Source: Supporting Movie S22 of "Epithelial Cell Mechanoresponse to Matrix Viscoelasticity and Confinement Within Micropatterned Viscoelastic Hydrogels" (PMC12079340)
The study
The authors make polyacrylamide gels whose stiffness (about 0.3 or 3 kPa) and stress relaxation can be set independently, coat them with fibronectin either all over or in narrow lines, and test how single human breast epithelial cells (MCF-10A) respond.

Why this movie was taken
It is one of four time lapses, one per gel type, of cells on 5 µm wide fibronectin lines. By its number and the supplement's list this is the stiff viscoelastic gel (about 3 kPa); the frames carry no gel label. Grey is DIC, blue is DNA (nuclei). Single panel; the image is rotated, leaving black corners. The lines are not visible in DIC and their direction is not labelled. For these experiments cells were plated about 24 h earlier and treated with mitomycin C to stop division. Images every 3 min for 15 h (301 frames); clock in hh:mm. Scale bar 100 µm.

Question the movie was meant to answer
What do individual cells do over 15 h on narrow adhesive lines on this gel, in shape, position, speed and direction of movement?

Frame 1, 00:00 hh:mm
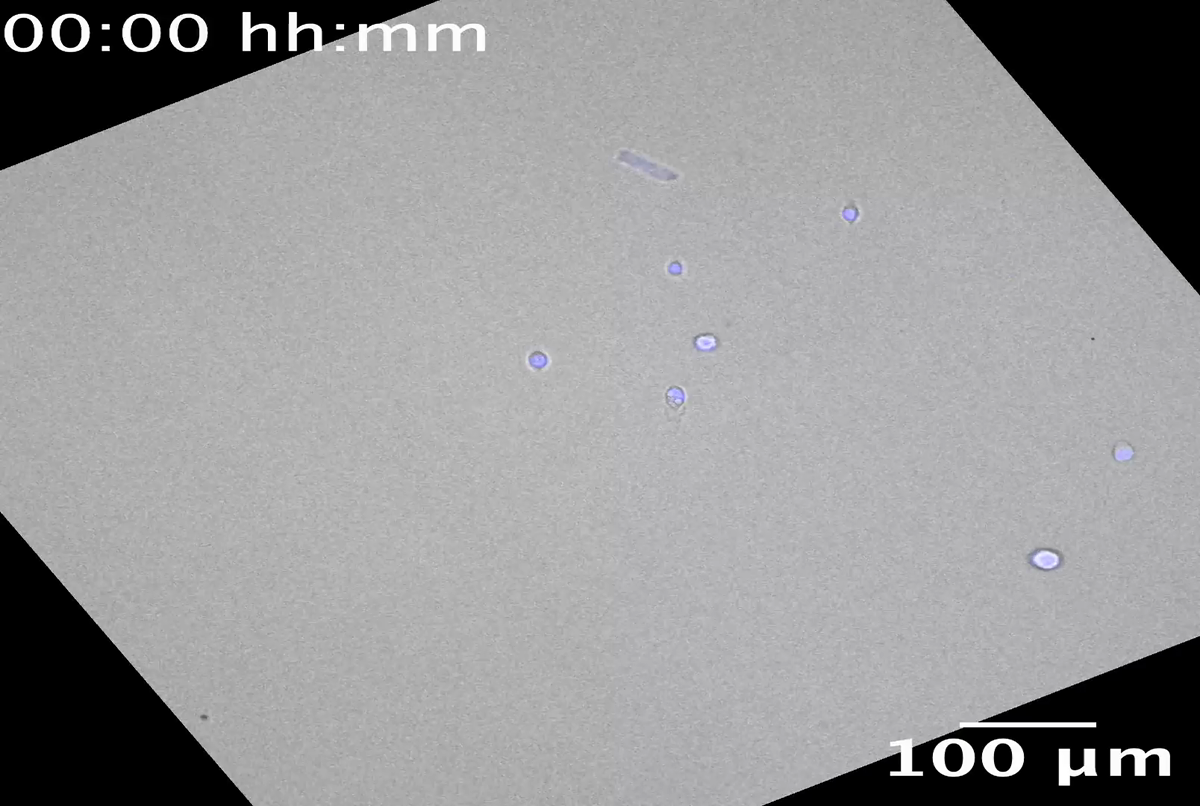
Each MCF-10A cell here is a single breast epithelial cell without neighbours, so its grip on the gel has to come through integrins binding fibronectin. Normally, bound integrins cluster into adhesions linked to actin, actin polymerisation pushes the edge outward, and myosin II pulls against the gel. A 5 µm line, narrower than the cell body, should restrict adhesion to one axis and favour elongation and back-and-forth or persistent travel along it. The experiment asks how this works on a gel of about 3 kPa that resists pulling at first but then relaxes, which could let adhesion tension dissipate.  Because mitomycin C blocks division, changes in shape and position should reflect adhesion and motility.

At the start, about a day after plating, the cells are poorly spread. Seven compact bodies, roughly 18–30 µm across with their rims, each carry DNA signal that fills much of the cell; they are round or only slightly elongated. (The picture is stretched about 1.5-fold in one direction, which makes round cells look oval; sizes and distances here allow for that.) Two round cells, one small and one large, have bright rims, suggesting they stand tall with little flattening. One of the central cells has a faint extension at one side, perhaps an early protrusion or a bleb. A pale rod about 50 µm long lacks a distinct nucleus, so it may be debris rather than an elongated cell. Rounding could mean weak adhesion, high contractility or poor health; one frame cannot separate these, or show motility.

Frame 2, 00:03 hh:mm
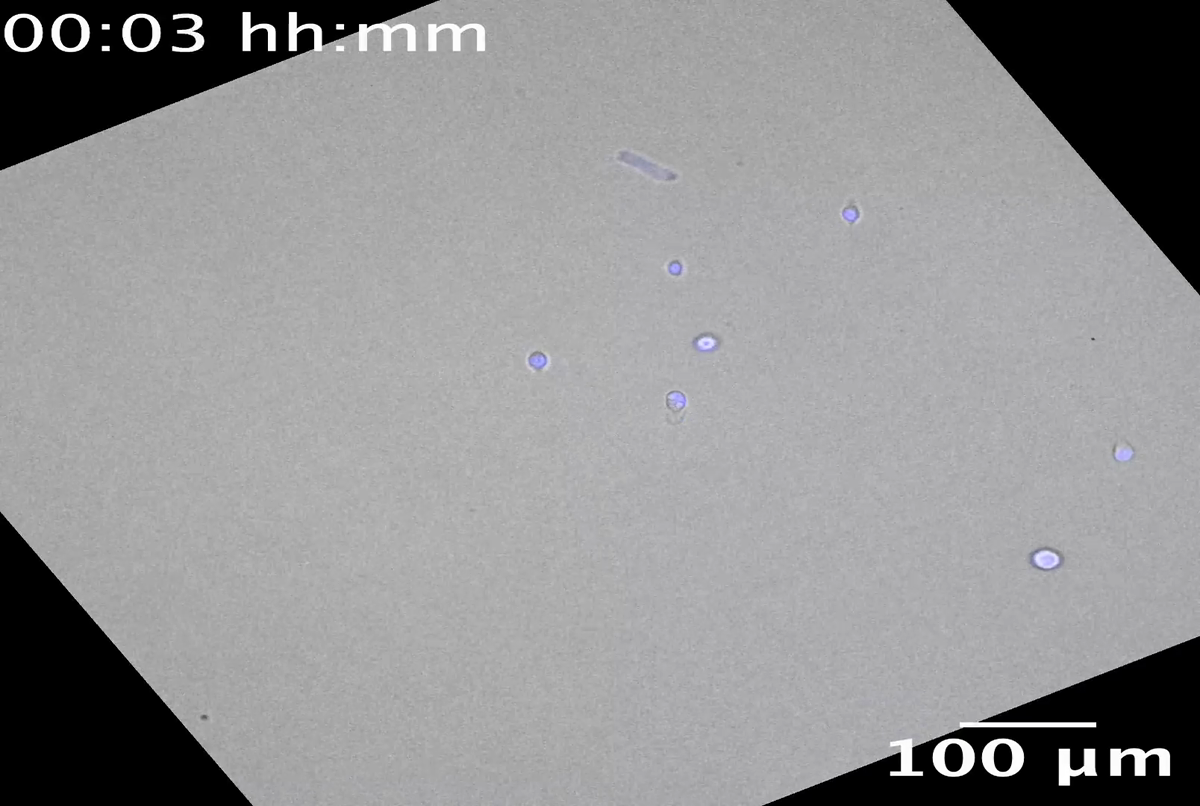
One MCF-10A cell, the central one with the faint extension, is already moving, and its extension leads. Over 3 min its nucleus and rounded body advanced about 5 µm toward the extension, whose thin front moved a similar few micrometres and is now clearer, about 14 µm beyond the body. The other cells stayed in place, so this is not stage drift. A bleb usually swells and retracts within a minute or two, so a persistent front with the body following fits an actin-driven lamellipodium better, probably gripping fibronectin while myosin II brings the nucleus forward. The step corresponds to roughly 1.5 µm/min, but a single interval cannot establish speed or persistence.

The other six cells neither spread nor travelled. The changed bright rims and centres of the two tall, round cells probably reflect a small focus shift. Rounding therefore does not by itself mean that a cell is immobile here: a compact body can travel behind a thin protrusion.

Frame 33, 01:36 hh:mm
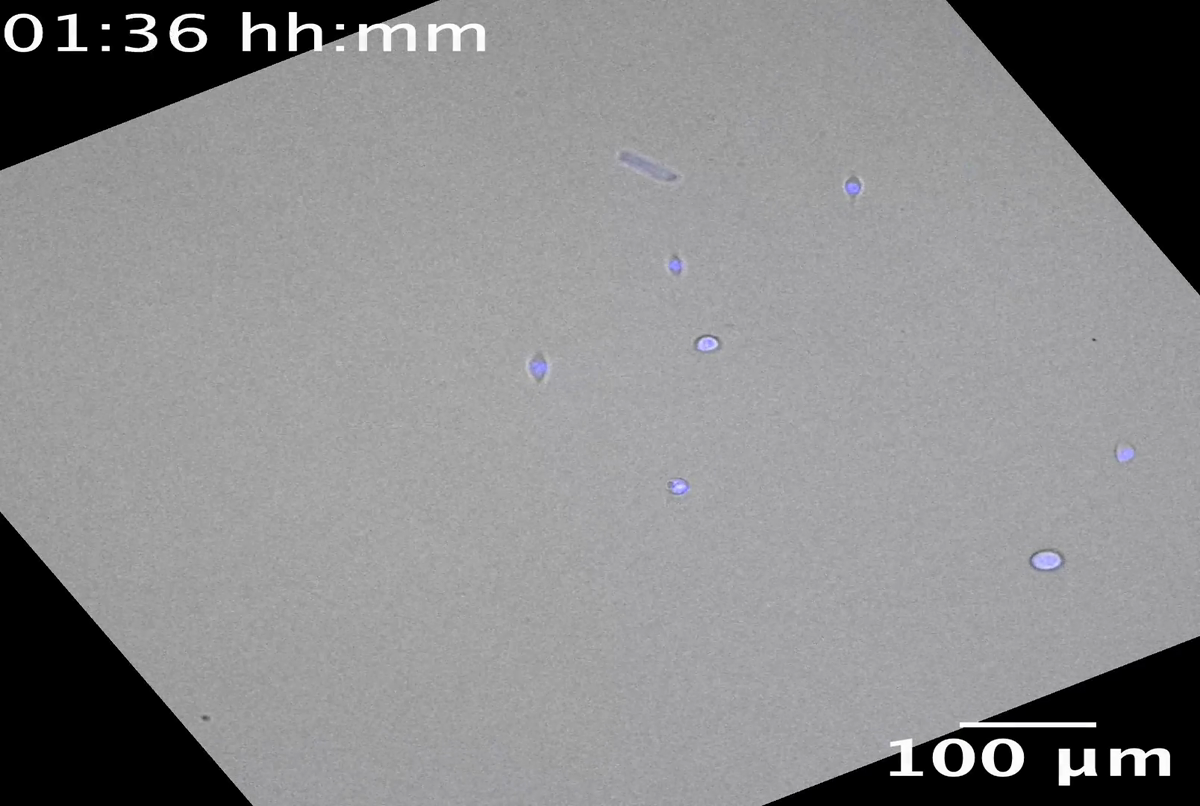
Two MCF-10A cells are migrating in opposite directions along parallel paths, which suggests that the fibronectin lines set the axis while each cell's own polarity sets the direction. The central migrating cell has travelled about 100 µm with almost no sideways deviation. It kept roughly 1.6 µm/min for the first half hour, then slowed to about half that without reversing. Its long front is no longer obvious, so protrusion or traction has probably weakened. The upper outer cell moved about 30 µm the other way, mostly later in the interval, and now trails a thin tail, consistent with rear adhesions that release slowly.

Two other cells became pointed along this same axis; the leftmost is now a short spindle, about 35 µm long, that shifted only about 8 µm. Opposing protrusions probably balance there, so elongation alone does not produce travel. The two bright-rimmed round cells and the cell nearest the edge stayed put. The bright-rimmed pair remain round with no points along the axis, so they may not be gripping a line well, although shape alone cannot show that.

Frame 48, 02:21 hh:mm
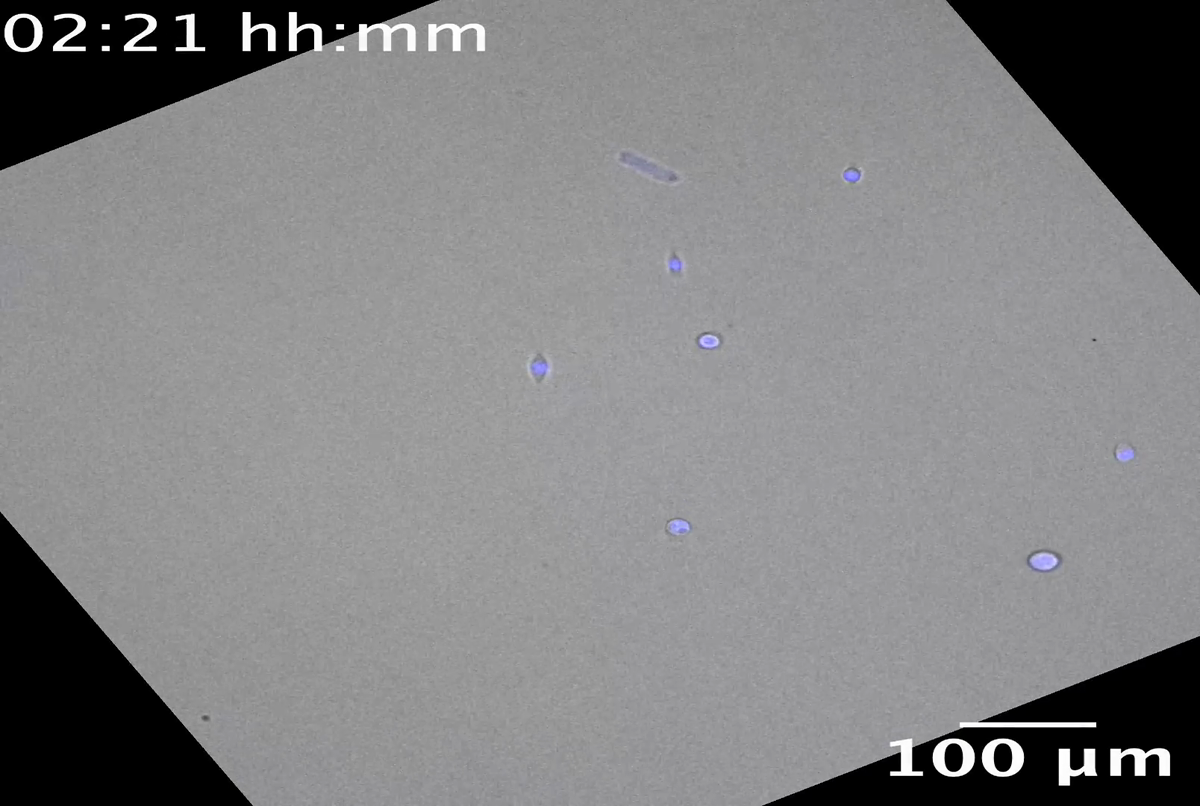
The central MCF-10A cell keeps migrating along its line at a steady pace. It advanced about 43 µm in 45 min, roughly 0.95 µm/min, without pausing or reversing, for a total of about 143 µm. Its body stays compact and round with no long front, which weakens my earlier idea that losing that front meant failing traction. A short protrusion, probably tucked under the rounded body and unresolved here, may be enough, with rear adhesions releasing about as fast as new ones form.

The upper outer cell moves differently: it held its pointed shape, then jumped about 11 µm forward within 9 min, lost its tail and has stayed nearly stationary and rounder since. Release of a stuck rear under myosin II tension would explain this, leaving the cell without a renewed front.

The two spindles kept both their shape and position, consistent with opposing ends in balance. The small round cell wobbles by 2–3 µm without net travel, as expected for a loosely held cell.

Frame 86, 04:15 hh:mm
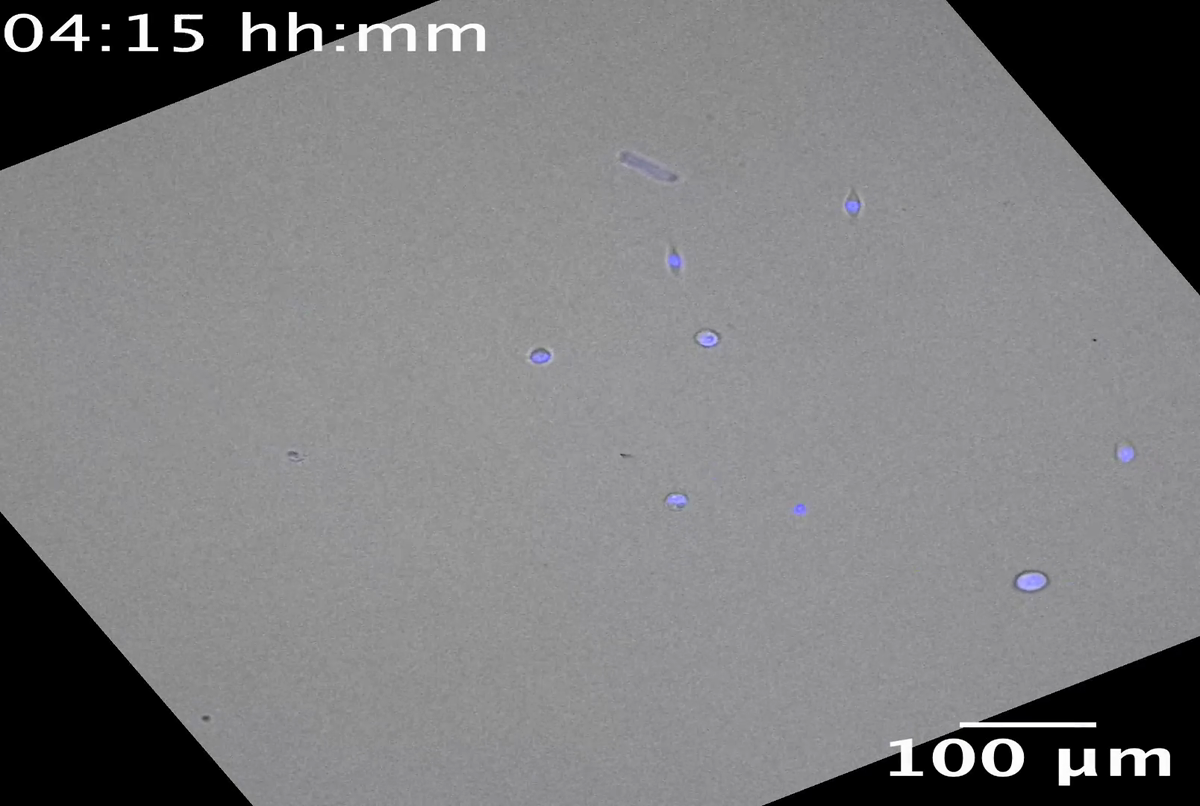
The MCF-10A cells are now switching direction along their axis, so an individual cell can repolarise even though its path stays fixed. The central migrating cell went on for about 39 µm until around 03:18 (roughly 0.7 µm/min), then reversed and retraced about 67 µm at nearly twice that speed, still as a compact, round body. Probably its front weakened and Rac-driven actin assembly took over at the former rear, since a narrow line offers few other exits. The upper outer cell also reversed: its new leading side became pointed by 03:00, the body followed by about 15 µm by 03:18, and it now trails a tail after 33 µm of travel.

The leftmost spindle rounded up between 03:57 and 04:15 with a shift of about 9 µm, as if one end lost grip and contraction pulled the body in. The other spindle holds. The large round cell slid obliquely by about 24 µm, which fits loose attachment. A small new DNA-positive body crosses the field in a straight line at nearly 30 µm/min, far faster than any cell here crawls, so it is carried by the medium rather than attached.

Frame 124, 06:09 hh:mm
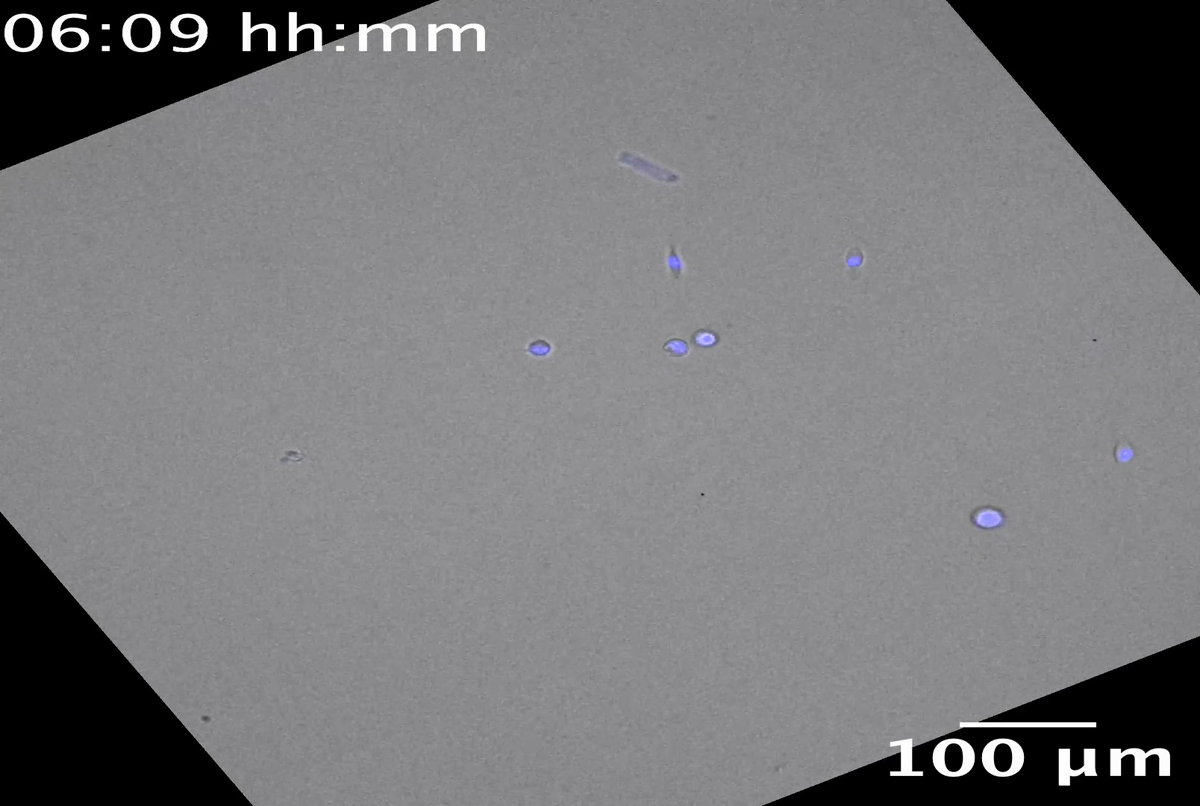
The central MCF-10A cell has kept its reversed polarity, carrying it about 168 µm in 114 min at a steady 1.3–1.8 µm/min. That is faster than before its reversal, and it still travels as a compact, round body with little sideways deviation. Front assembly and rear release are probably well matched. It now lies beside the small bright-rimmed round cell, about 22 µm between centres, without visibly slowing or deflecting it. The spindle ahead on its path still holds in place.

The upper outer cell moves in bursts: it stalled and lengthened at both ends, then rounded while advancing about 20 µm by 04:54, as if a stretched rear released. It crept on at about 0.7 µm/min and has stalled since 05:51.

The large round cell first slid sideways by about 30 µm, then from about 04:50 turned along the common axis for some 80 µm while changing shape. It may have engaged a line, so my loose-attachment reading probably no longer holds.

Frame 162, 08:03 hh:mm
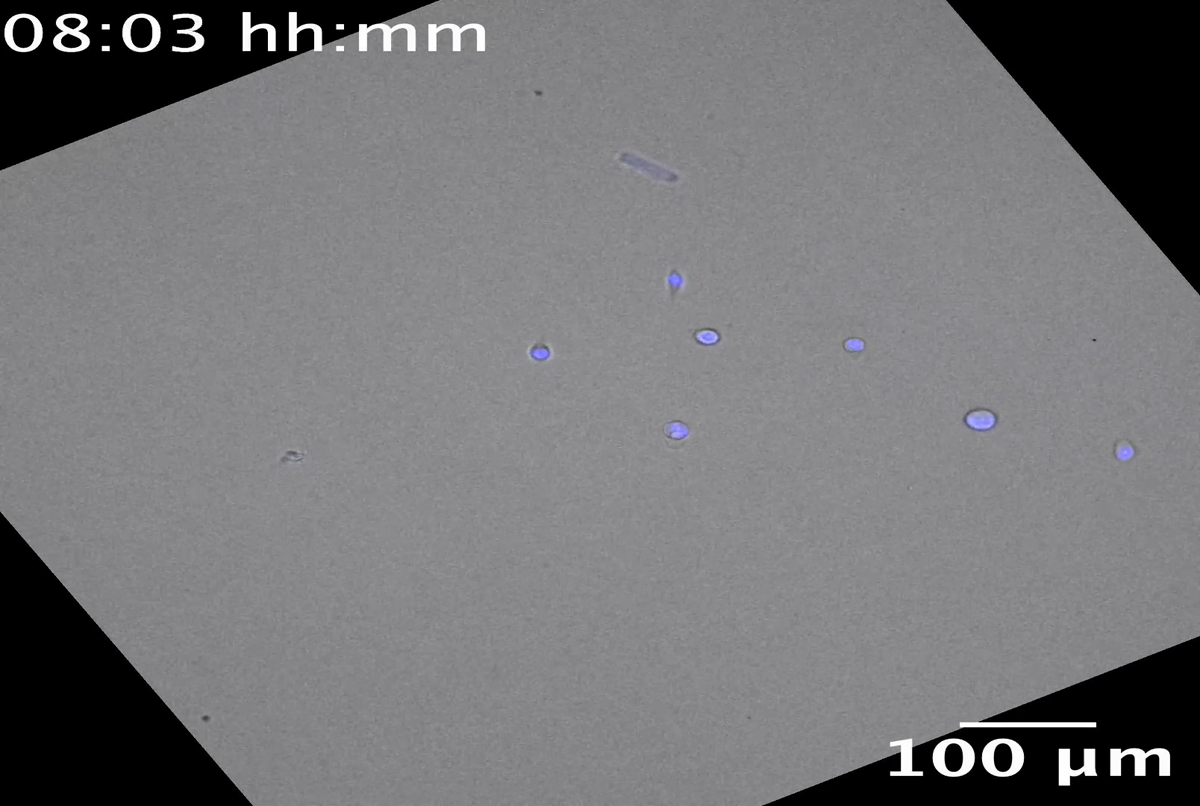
The central MCF-10A cell repolarises again, so direction switching on this gel is repeatable. It advanced about 15 µm more, then reversed near 06:27 and retraced about 107 µm along the same path at about 1.1 µm/min. The turn came while it lay against the side of the small round cell, so contact inhibition could have contributed; its earlier reversal suggests that spontaneous front loss may suffice.

The large round cell migrates along the common axis, covering about 107 µm at an average of 0.9 µm/min with little sideways drift, which strengthens the case for line engagement. The upper outer cell left its stall by pulling in to a compact round body within 18 min, then continued at about 0.8 µm/min for some 91 µm in total. All three movers are compact, probably because adhesions turn over before stretching the body.

The spindle's balance is weakening: one end shortened and it crept about 20 µm. The leftmost cell first crept about 15 µm one way while becoming slightly pointed, then shifted back about 22 µm between 07:21 and 07:45, ending nearly where it began, perhaps after one end detached.

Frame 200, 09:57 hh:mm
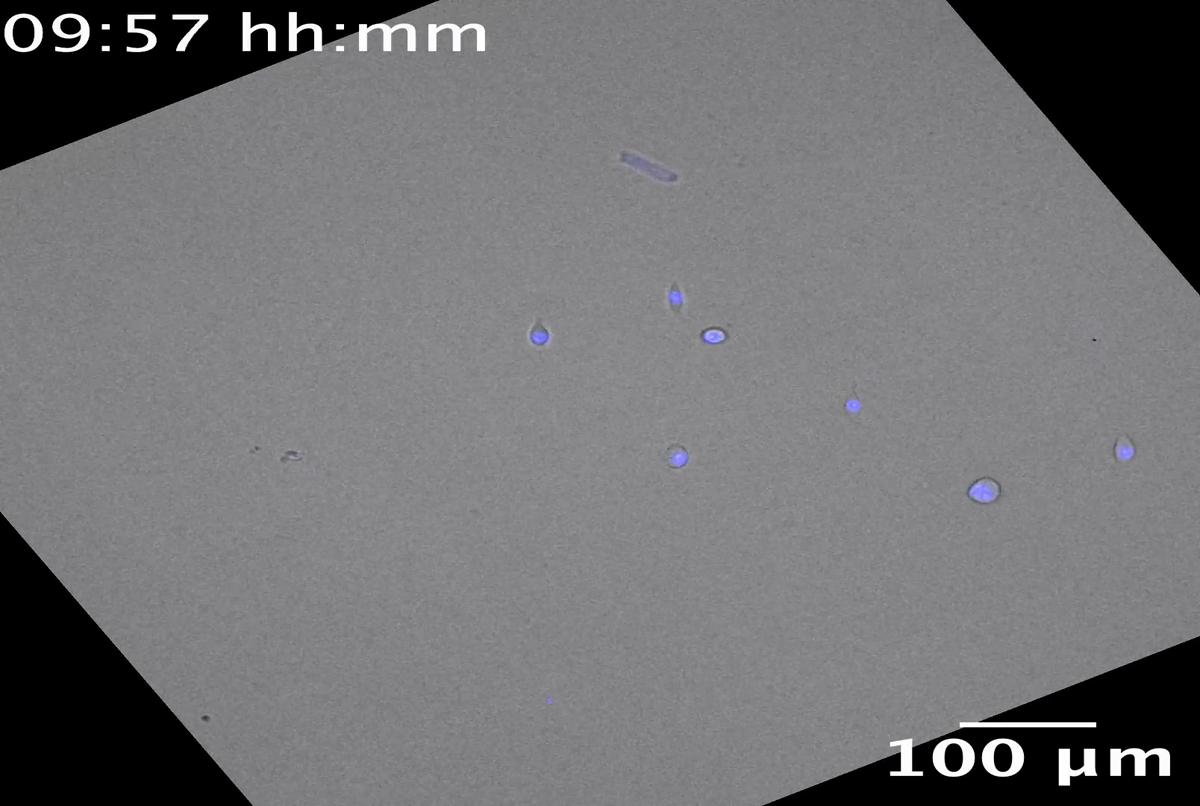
Rear detachment now limits the large round cell. It slid about 15 µm further until 08:18, then repolarised and by 08:42 had stretched into a roughly 45–50 µm wedge with a tapered tail. Its nucleus crept away from the tail at about 0.6 µm/min; between 09:39 and 09:57 the tail vanished, the body rounded and it jumped about 41 µm. Myosin II tension probably broke held rear adhesions. My earlier idea that movers stay compact because adhesions turn over before stretching them therefore does not hold for this cell.

The central MCF-10A cell slowed, reversed near 09:20 and retraced about 20 µm with no cell within 150 µm, so contact is not required; fading front activity may suffice. The upper outer cell kept its direction for 66 µm overall, pausing and slipping back slightly between 08:24 and 08:45. The leftmost cell alternates: it travelled about 30 µm one way by 09:12, then moved about 38 µm the other way, now with a pointed leading end. The edge cell has extended one pointed end without moving its nucleus, so protrusion alone does not produce travel.

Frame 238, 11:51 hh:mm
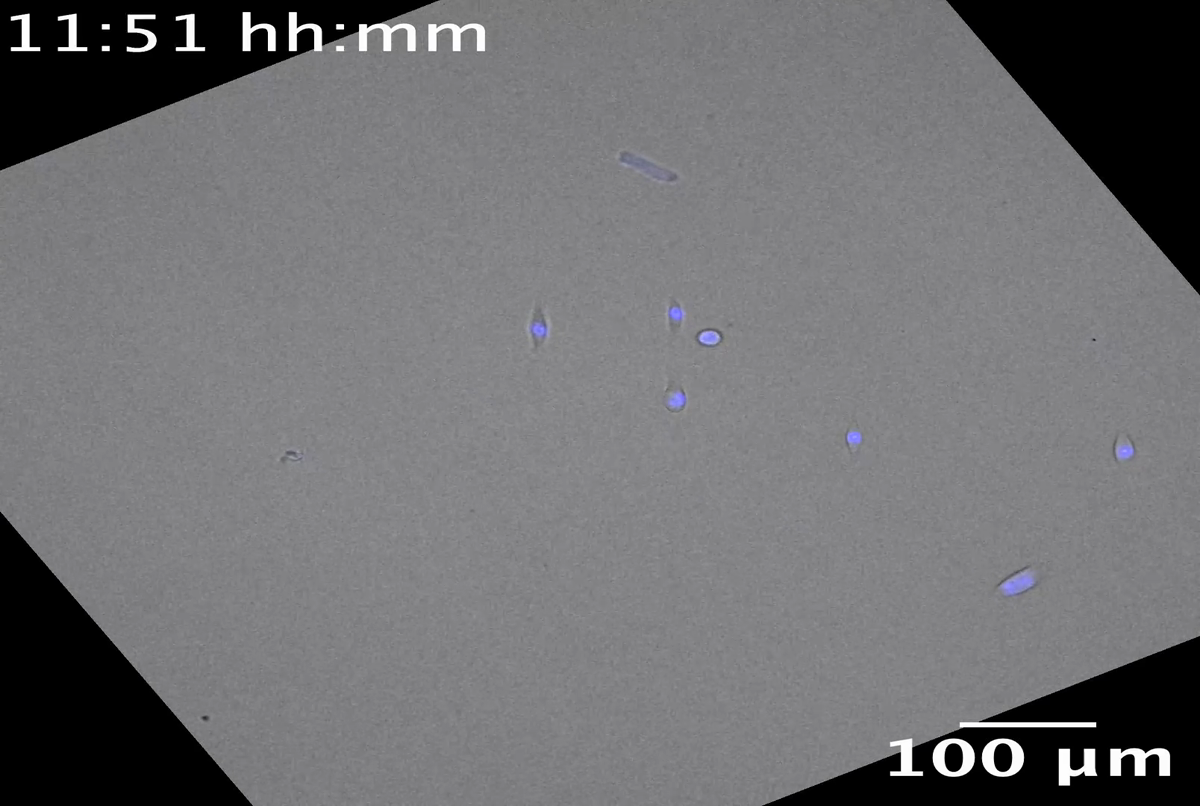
Losing its stuck rear seems to have freed the large round MCF-10A cell: it ran about 97 µm straight along the common axis by 11:12, at a steady 1.3 µm/min and again as a compact body. By 11:33 it had veered off this axis by some 15–20 µm; it then stalled, stretched obliquely. It may have lost its line or caught another adhesive patch, so lines guide this cell without fully confining it.

The upper outer cell shows the reverse transition. It slowed from about 0.5 to near 0.1 µm/min while becoming pointed at both ends, probably because its former rear began to compete with the front. The leftmost cell likewise advanced about 16 µm until 10:36, slipped back about 9 µm and settled as a longer spindle, some 40 µm from point to point.

The central cell kept its latest polarity but only at about 0.6 µm/min, and since about 11:10 it shows a faint leading extension again, so this mover is no longer round. The spindle ahead crept about 18 µm toward it while still elongated, so two-ended shape slows travel without abolishing it. The edge cell remains pointed and stationary.

